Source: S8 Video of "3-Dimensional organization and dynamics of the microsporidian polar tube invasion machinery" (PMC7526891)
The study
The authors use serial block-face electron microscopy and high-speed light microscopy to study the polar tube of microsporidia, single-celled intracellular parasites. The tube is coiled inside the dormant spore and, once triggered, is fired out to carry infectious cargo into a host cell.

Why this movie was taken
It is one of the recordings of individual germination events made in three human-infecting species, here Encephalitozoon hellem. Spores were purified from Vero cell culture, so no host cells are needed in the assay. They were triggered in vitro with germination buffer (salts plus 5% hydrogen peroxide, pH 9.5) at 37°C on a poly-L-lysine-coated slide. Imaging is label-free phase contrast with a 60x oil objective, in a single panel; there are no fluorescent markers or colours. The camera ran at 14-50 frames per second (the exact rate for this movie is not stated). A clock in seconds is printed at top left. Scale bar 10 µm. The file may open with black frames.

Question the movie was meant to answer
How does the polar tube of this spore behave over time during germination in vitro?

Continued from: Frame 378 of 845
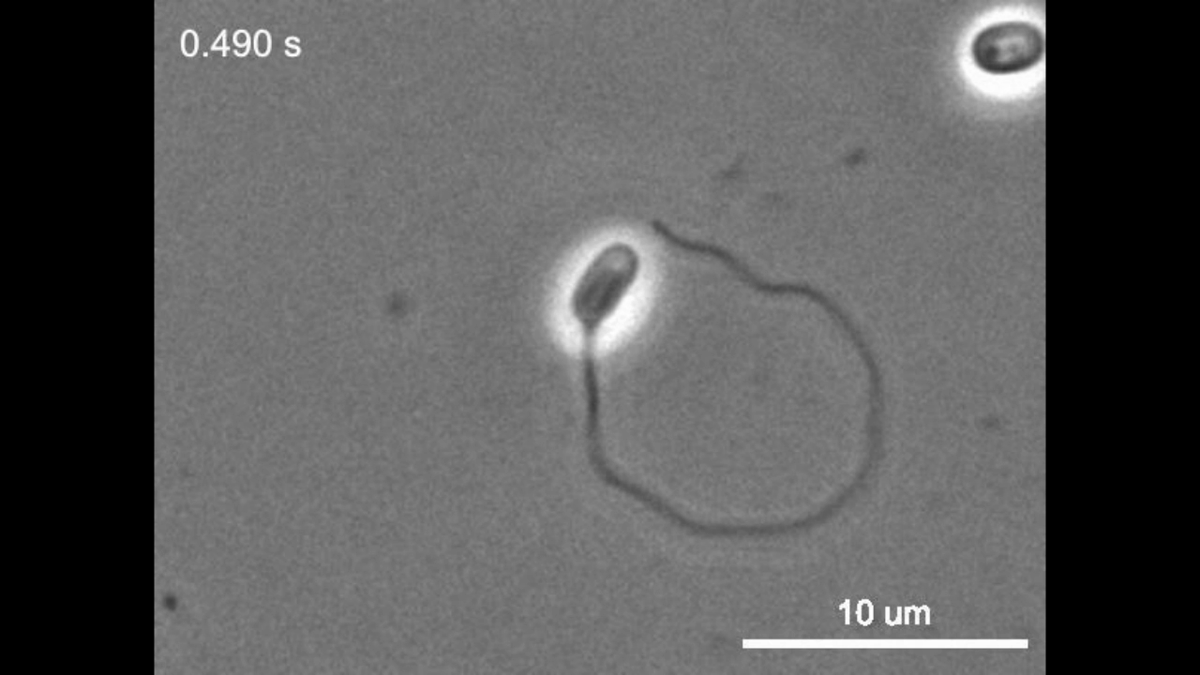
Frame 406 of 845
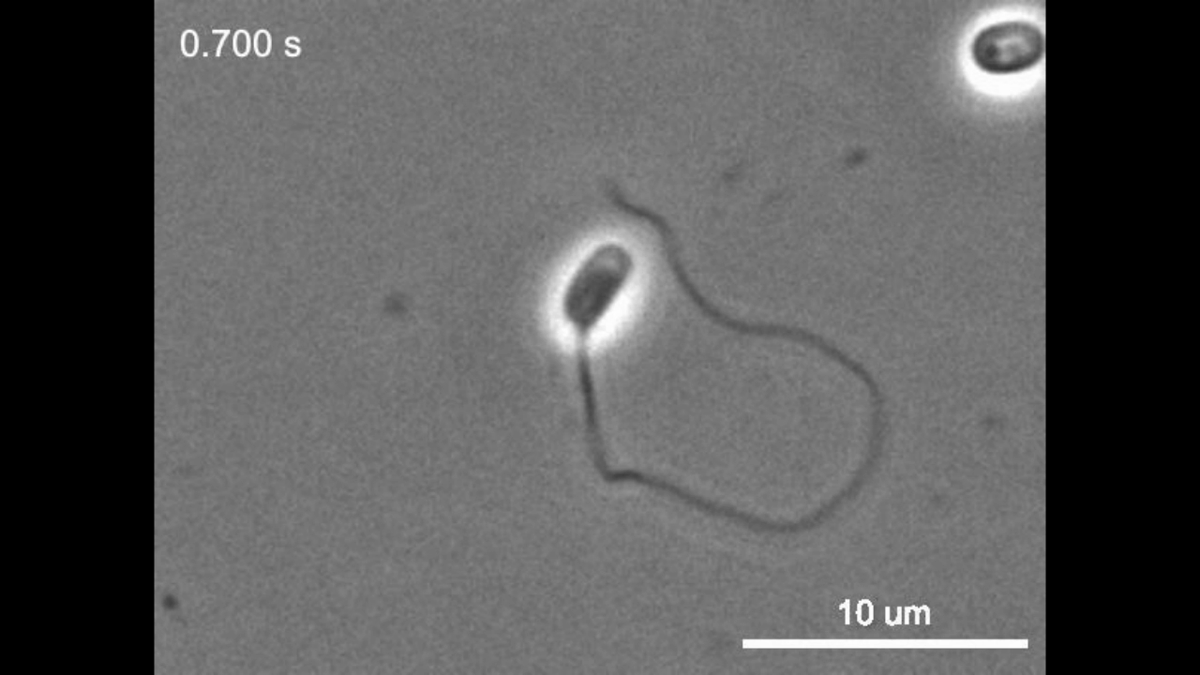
The tube crosses from fast firing into slow extension, and its wall behaves differently along its length. It gains about 1.5 µm between 0.490 and 0.700 s, to roughly 30–31 µm. That is near the limit of tracing, but at about 7 µm/s it suggests that weak eversion may continue without a true stop.

Beyond the loop, short waves merge into one broad inward curve by 0.700 s, as expected when a springy filament relaxes against viscous drag. The first bend does the opposite: it tightens by 0.560 s and is already an elbow by 0.630 s. The spore is moving at the same time. It drifts about 0.2 µm by 0.560 s while the straight basal segment swings by several degrees, then shifts back by about 0.4 µm by 0.700 s. A push or pull from the spore could therefore have helped to form the kink. A local soft spot, perhaps buckling as internal pressure falls, is also plausible.

The spore's apical half looks darker at 0.700 s, though a small tilt could do this. No sporoplasm emerges at the faint tip.

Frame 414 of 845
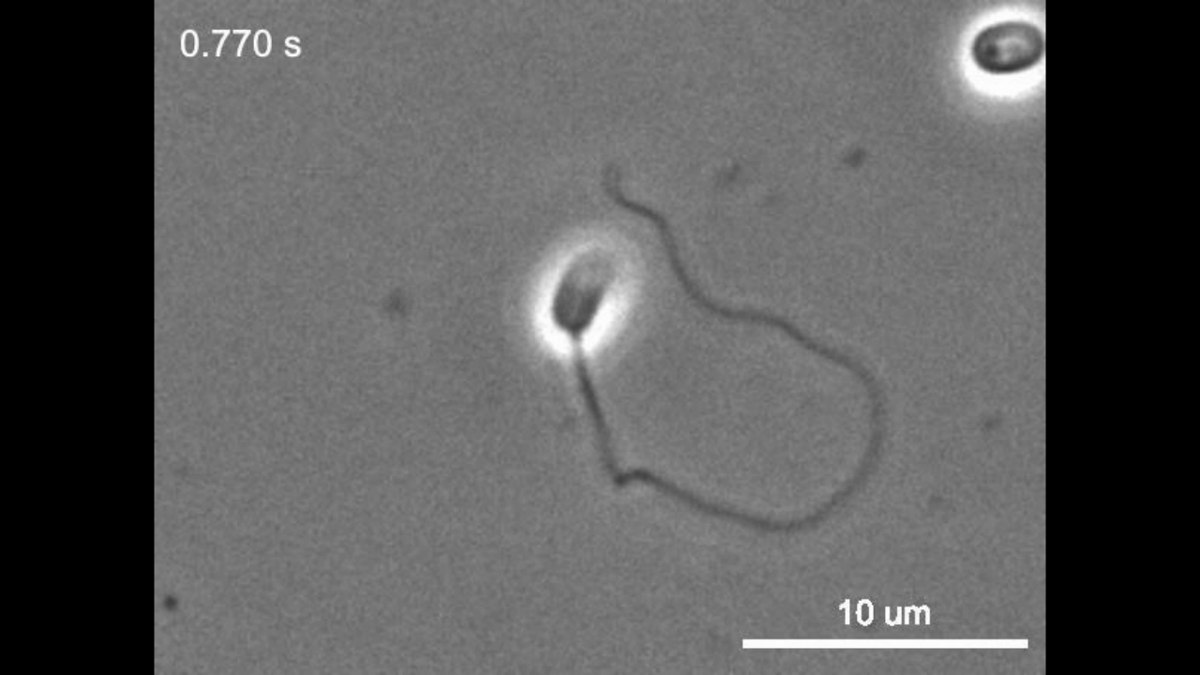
The spore and its basal tube segment turn as a linked unit while the tube tip creeps onward. In 0.070 s the spore apex shifts about 0.4 µm one way and the elbow about 0.4 µm the other, rotating the straight segment between them by roughly 7°. The elbow is therefore not yet a fixed anchor, so any hold on the slide that made it a hinge near 2 s was weak or came later. It also sharpens into a small cusp, as expected if a soft spot in the wall buckles while the neighbouring tube relaxes.

The spore's posterior end blurs and pales while its apex stays fairly sharp, so the body is probably tilting, with no clear loss of contents. The dark apical half remains unidentified.

The loop largely holds, while the faint tip extends by about 0.6 µm and turns outward. At roughly 9 µm/s, that fits weak continued eversion, although refocusing could contribute. No sporoplasm emerges.

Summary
A microsporidian spore stores a coiled polar tube behind a stiff coat. In other work, osmotic pressure is thought to fire it, probably by eversion, and drive sporoplasm through it. This *E. hellem* spore is phase-bright and loaded until 0.140 s. By 0.210 s its apex has opened and about 10 µm of tube is out. The tube reaches about 20 µm at 0.280 s, 26 µm at 0.350 s and 29 µm by 0.490 s. Meanwhile the spore loses most of its refractility, the posterior end last.

Slow extension follows, to about 37–38 µm at 1.890 s and roughly 40 µm by about 3.4 s, with no clear growth afterward. A bend near the spore sharpens into an elbow by 0.630 s and a cusp by 0.770 s. After 1.890 s the spore swings about this cusp and leaves focus. Motion nearly stops by 4.200 s, with no sporoplasm visible at the tip. The title calls this incomplete germination. The section from frame 316 replays the same spore at quarter speed.

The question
The tube fires at 140 µm/s or more, slows sharply within about 0.3 s of rupture, then creeps forward for seconds while bending flexibly. It stays attached to the spore, and new length appears mainly beyond earlier curves, which fits eversion at the tip without proving it.

Two complete *E. hellem* events from the same study show what is missing. Their tubes reached about 53 µm (S4 Video) and 58 µm (S6 Video), and a dark sporoplasm droplet appeared at the tip within about 0.5 s and 1 s of firing. This spore starts at a comparable speed but stalls early, ends shorter and shows no droplet.

The movie answers the question clearly for tube emergence, length and path (frames 111–238; replay 316–414), but only partly overall. Rupture falls between images 70 ms apart. Focus loss makes late lengths uncertain. Cargo inside the tube is unlabelled, so no visible delivery (frames 175–267) cannot show whether the failure was low pressure, a jam or late release.

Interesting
1. Extension has two phases, a burst that exceeds 100 µm/s at first and a creep below 10 µm/s. Residual pressure could drive the slow one. I am confident of the slowing and of growth up to about 1 s, when tube appears beyond a corner that stays in place. I am less sure of the last 2–3 µm, because tube may have returned to focus. Test: faster volumetric imaging while varying external osmolarity.

2. A persistent cusp forms about 5 µm from the spore after fast firing ends (frames 406–414), while the spore is also moving. It could be a soft spot that buckles as pressure falls, or a kink pushed in by the spore, and might block cargo. The cusp is clear; its role is a guess. Later growth argues against full blockage, and the stall came before the kink. Test: compare its frequency in complete and incomplete events, label nuclei, and examine the same tube by electron microscopy.

3. The tube may still hold contents. In the complete S6 event, tube contrast fell by about 40–50% between firing and delivery, whereas here the tube beside the spore keeps its contrast from 0.42 to 1.89 s. In another species, empty tubes are thinner than cargo-filled ones, and tubes in incomplete events do not shorten (PMC10931468). Focus also affects contrast, so this is suggestive only. The spore dims from the apex backward (frame 119), early on by more than the tube's volume can explain, so water entry or leakage is probable. Complete spores dim too, so dimming does not prove delivery. Test: label nuclei and cytoplasm, and time the entry of a small fluorescent tracer.

